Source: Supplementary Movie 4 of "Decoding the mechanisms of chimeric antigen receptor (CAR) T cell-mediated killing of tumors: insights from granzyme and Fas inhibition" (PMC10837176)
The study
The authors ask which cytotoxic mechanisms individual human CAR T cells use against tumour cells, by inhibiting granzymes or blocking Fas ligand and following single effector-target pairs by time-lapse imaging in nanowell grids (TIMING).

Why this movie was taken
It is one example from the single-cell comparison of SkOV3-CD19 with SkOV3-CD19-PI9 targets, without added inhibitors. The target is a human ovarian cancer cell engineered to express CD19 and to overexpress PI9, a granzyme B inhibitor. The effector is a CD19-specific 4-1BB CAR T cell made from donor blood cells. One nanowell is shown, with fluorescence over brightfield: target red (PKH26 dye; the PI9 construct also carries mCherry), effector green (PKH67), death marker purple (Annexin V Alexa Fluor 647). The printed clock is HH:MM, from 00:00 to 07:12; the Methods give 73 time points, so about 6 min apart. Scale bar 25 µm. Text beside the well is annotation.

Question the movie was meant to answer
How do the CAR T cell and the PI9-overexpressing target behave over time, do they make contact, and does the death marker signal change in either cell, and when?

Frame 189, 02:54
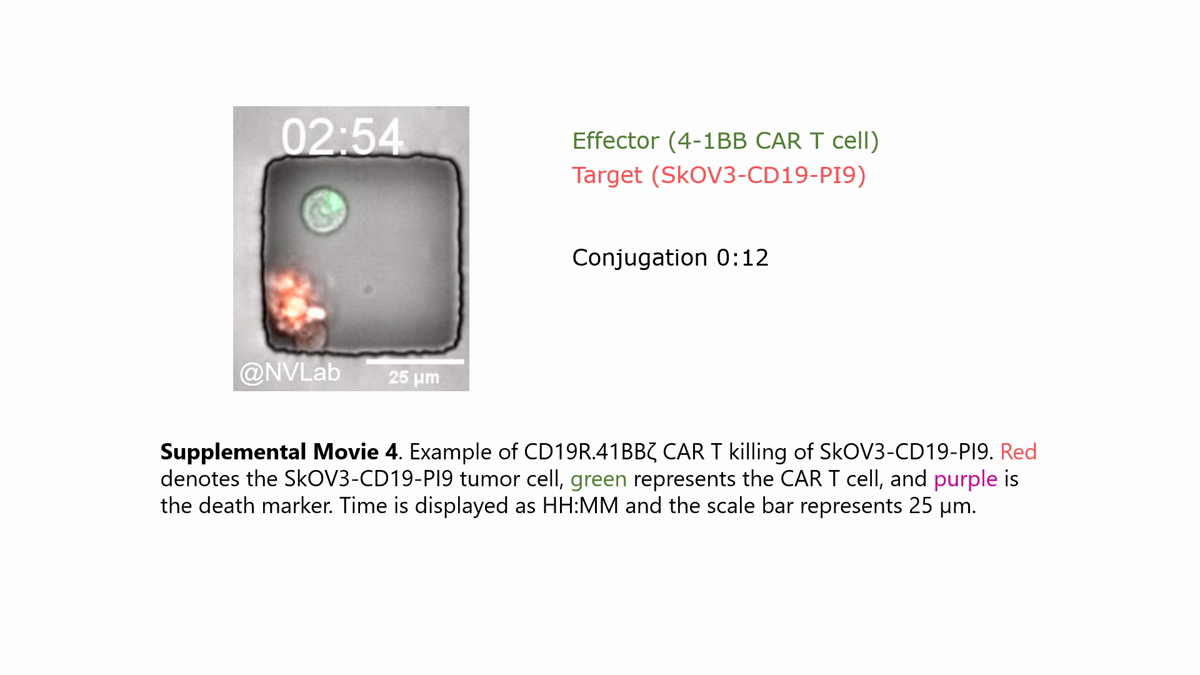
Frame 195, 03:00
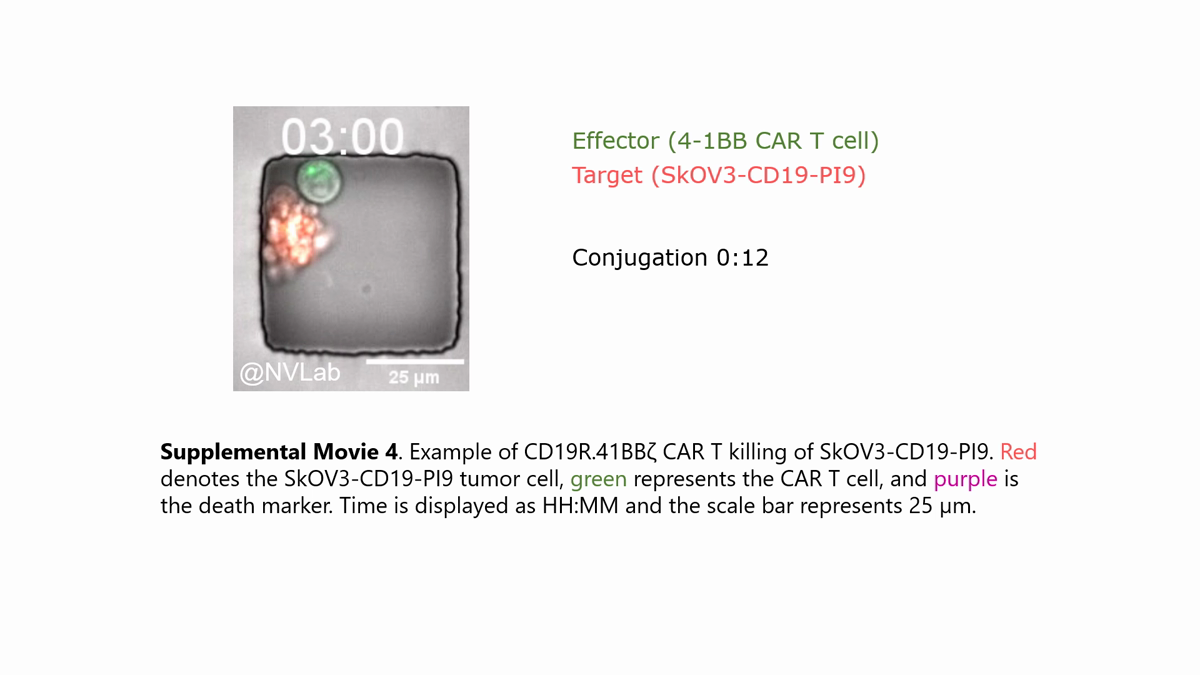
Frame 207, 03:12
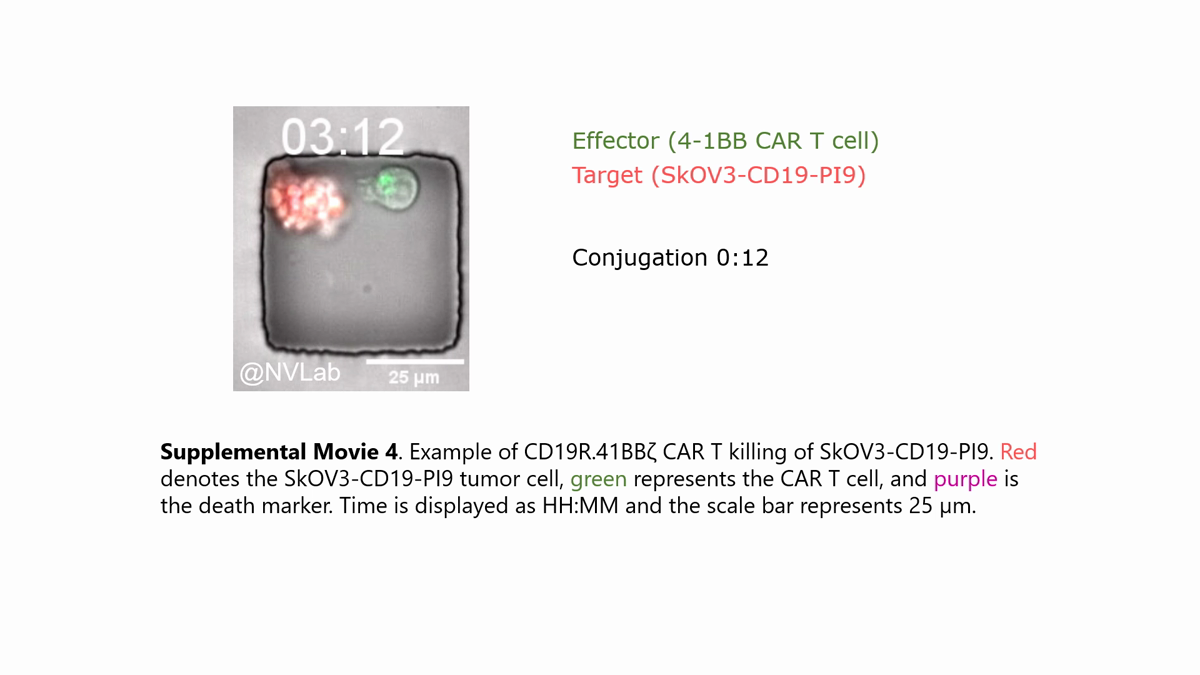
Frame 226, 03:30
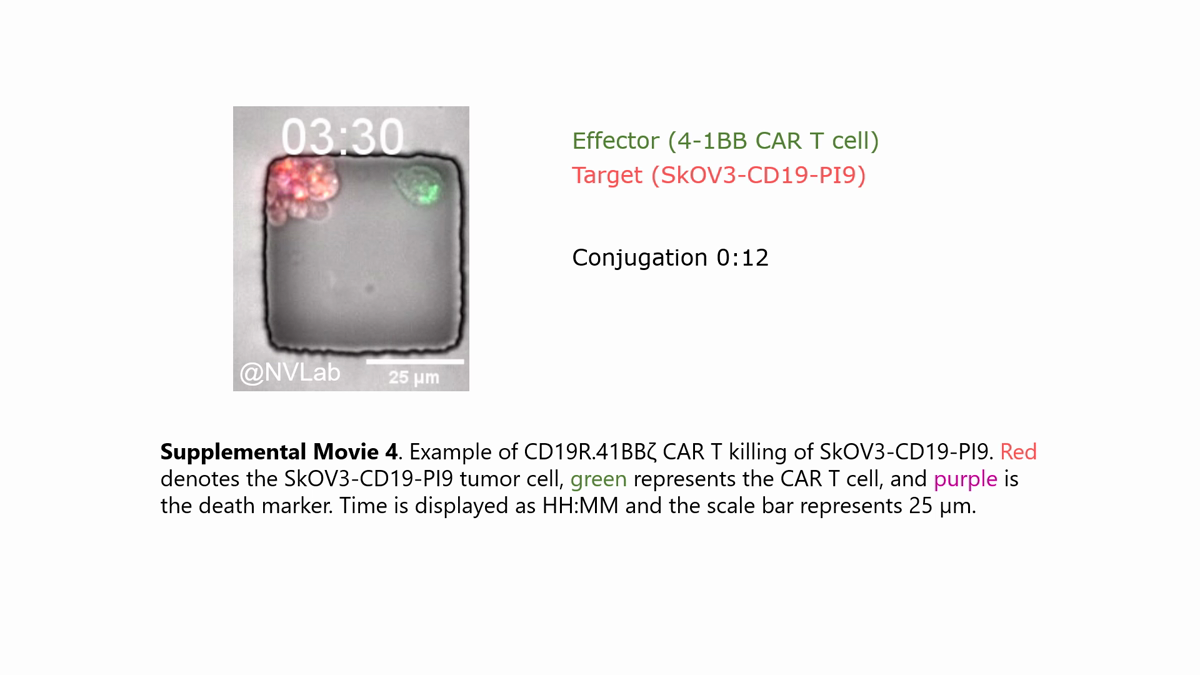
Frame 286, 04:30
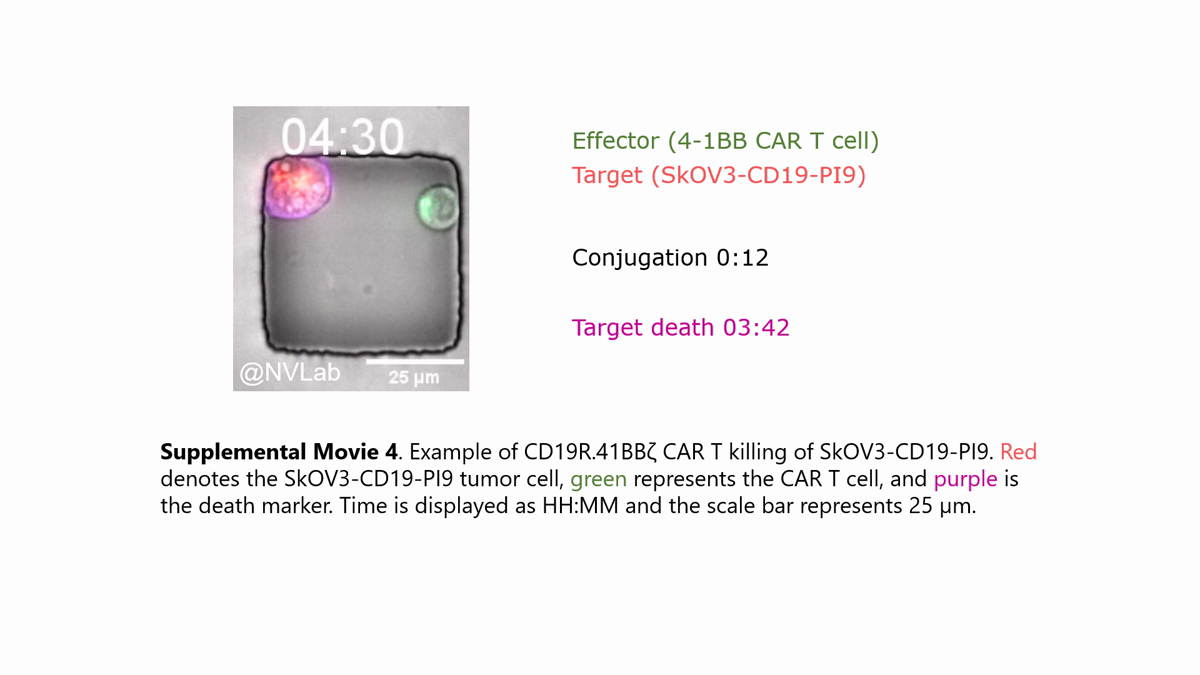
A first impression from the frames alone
A lobed corpse abruptly becomes one smooth body as an Annexin V rim appears. Seen: many packed lobes at 03:36; a smooth continuous outline with an Annexin V rim at 03:48, still enclosing pale globules. The notes report no gain in visible area during the switch and slow swelling afterwards. Known: apoptotic blebs usually retract, detach or lyse. Inference: loss of cortical tension may let lobes flow back together, one membrane bleb may balloon around them, or pore opening may let the cell relax. The rim appearing together with the smoothing suggests a single membrane event rather than gradual phosphatidylserine spread. A change of viewing side is unlikely to explain lasting smoothness.

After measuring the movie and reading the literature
Blebbed dying tumour cells smooth back into one body
In both filmed ovarian cancer cells killed by a CAR T cell (2 of 2), the dying cell broke into bubble-like lobes and then drew them back into one smooth body, and the death stain had begun to appear before the smoothing.

First, the limits. The movie carries no permeability dye, actin marker or 3D view, so the cause of the smoothing cannot be tested here. My attempts to measure outline smoothness also failed, and the shape change rests on the images.

Those images are clear. The target is a cluster of separate lobes at 03:18-03:30, largely fused at 03:36, nearly continuous at 03:42 and smooth at 03:48, with pale globules inside, and it remains so to 07:12. Time points are distinct and the background is constant. The visible area falls from about 327 to 273 um2, then grows to 402 um2 (loose mask).

The reader took the Annexin V rim and the smoothing as one membrane event. This is only partly right. An outline rim does become visible at 03:42-03:48, but stained pixels appear between the lobes at 03:18 (0 at 03:12, 429 at 03:18) and rise through the switch without an isolated step; the onset holds at thresholds 8 to 20. Movie 3, a SkOV3 cell without PI9, repeats the sequence: stain from 01:24, merging from 02:18. Stain before smoothing is thus 2 of 2 SkOV3 cells. However, in Movie 3 the stained area is flat at 1701-2063 px while lobed and then rises from 1732 to 3278 px in 12 min as the lobes merge. That step supports a coupling of merging with stain spread in 1 of 2 cells.

Other counts narrow the claim. Slow swelling is measured in 1 of 2 SkOV3 cells; Movie 3 stayed roughly flat. In Movie 2 brief bulges vanished before evident purple stain, and Movie 1 rounded up without a lobed cluster. All four targets end as smooth Annexin V-positive bodies.

I favour apoptotic blebbing passing into secondary necrosis (about 0.7). Active bleb retraction before the loss of integrity (0.15) and ballooning of one bleb around the others (0.25, overlapping) remain open. Blebbing followed by ballooning is filmed in PMC5216131, and swelling of T-cell targets at secondary necrosis is reported in PMC9043813. Gasdermin E is a candidate but not always required (PMC12697764).

The source text and supplement text do not discuss the transition. Fig. 6C appears to show this cell, lobed and already stained, as the death frame at 3:12, while the movie states 03:42. What is left as new is a re-fusion of lobes, with its timing, in two SkOV3 cells: a modest new case of a known process.

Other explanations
1) One large bleb balloons around the rest: large lobe at 03:30-03:36 and large pale blebs in Movie 3; for: globules end up inside one outline. Against: in Movie 3 several blebs shrink into the body together. About 0.25, as the geometric route; it may accompany secondary necrosis. 2) Gasdermin pore opening as the specific trigger: compatible with swelling, untested; about 0.3 as the cause. 3) Active bleb retraction by a still-contractile cortex, then loss of integrity: compatible with the contraction to 273 um2 and with Movie 2 smoothing before evident stain; about 0.15 (raised from a first estimate of 0.05 because of these two results). 4) Projection, focus or corner packing: under 0.1; smooth for 3.5 h, globules inside, and repeated in Movie 3, though that cell lies against the lower wall. Not excluded by any 3D data. 5) Splicing or overlay rescaling: excluded over this interval.

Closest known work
Closest, opened: PMC5216131 (passages): time-lapse of etoposide-treated macrophages, apoptotic blebbing progressing to membrane swelling and ballooning, dependent on DFNA5/GSDME; same order of shapes, different cell and trigger, no lobe re-merging in the passages read. PMC9043813 (passages): CTL-killed NALM6 go from apoptosis to secondary necrosis with volume increase; same setting type, no lobe merging described. PMC12697764 (passages): secondary necrosis can occur without GSDME. PMC6288192 (passages): GSDME does not limit apoptotic disassembly in Jurkat/THP-1. PMC8720079 (passages): GSDME permeability in anti-Fas secondary necrosis. PMC9754625 (passages): NINJ1 loss or glycine keeps pyroptotic cells ballooned. PMC10657445 (passages): NINJ1 regulates permeability in secondary necrosis and, by its title, is activated by swelling. PMC10563152 (passages): nowell-grid TIMING; Annexin V late and inconsistent compared with apoptotic bodies. What is left as new: only the re-fusion of lobes in SkOV3 CAR T targets, with its timing against Annexin V, in two cells.

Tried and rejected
Outline smoothness could not be measured: brightfield-difference segmentation and edge tracing followed well shading, and solidity of the loose red mask did not separate lobed from smooth (0.96 at 03:30 and 0.959 at 03:48). Those numbers do not support the shape change; it rests on the images. Phase-correlation drift in x (22.6 px) was a failed fit. First segmentation cropped the cell and was replaced. Movie 2 blue-minus-green starts strongly negative because of the orange dye and rises slowly from before the bulges (-38 at frame 250, -25 at 298, +21 at 450), so its Annexin V onset cannot be dated from this signal; the same dye offset may delay apparent onset in Movie 4. mCherry loss could not be separated from the purple overlay. My first wording that Movies 1 and 2 had nothing to merge was too strong and is corrected. Searches 33-35 found no direct description of bleb re-merging.

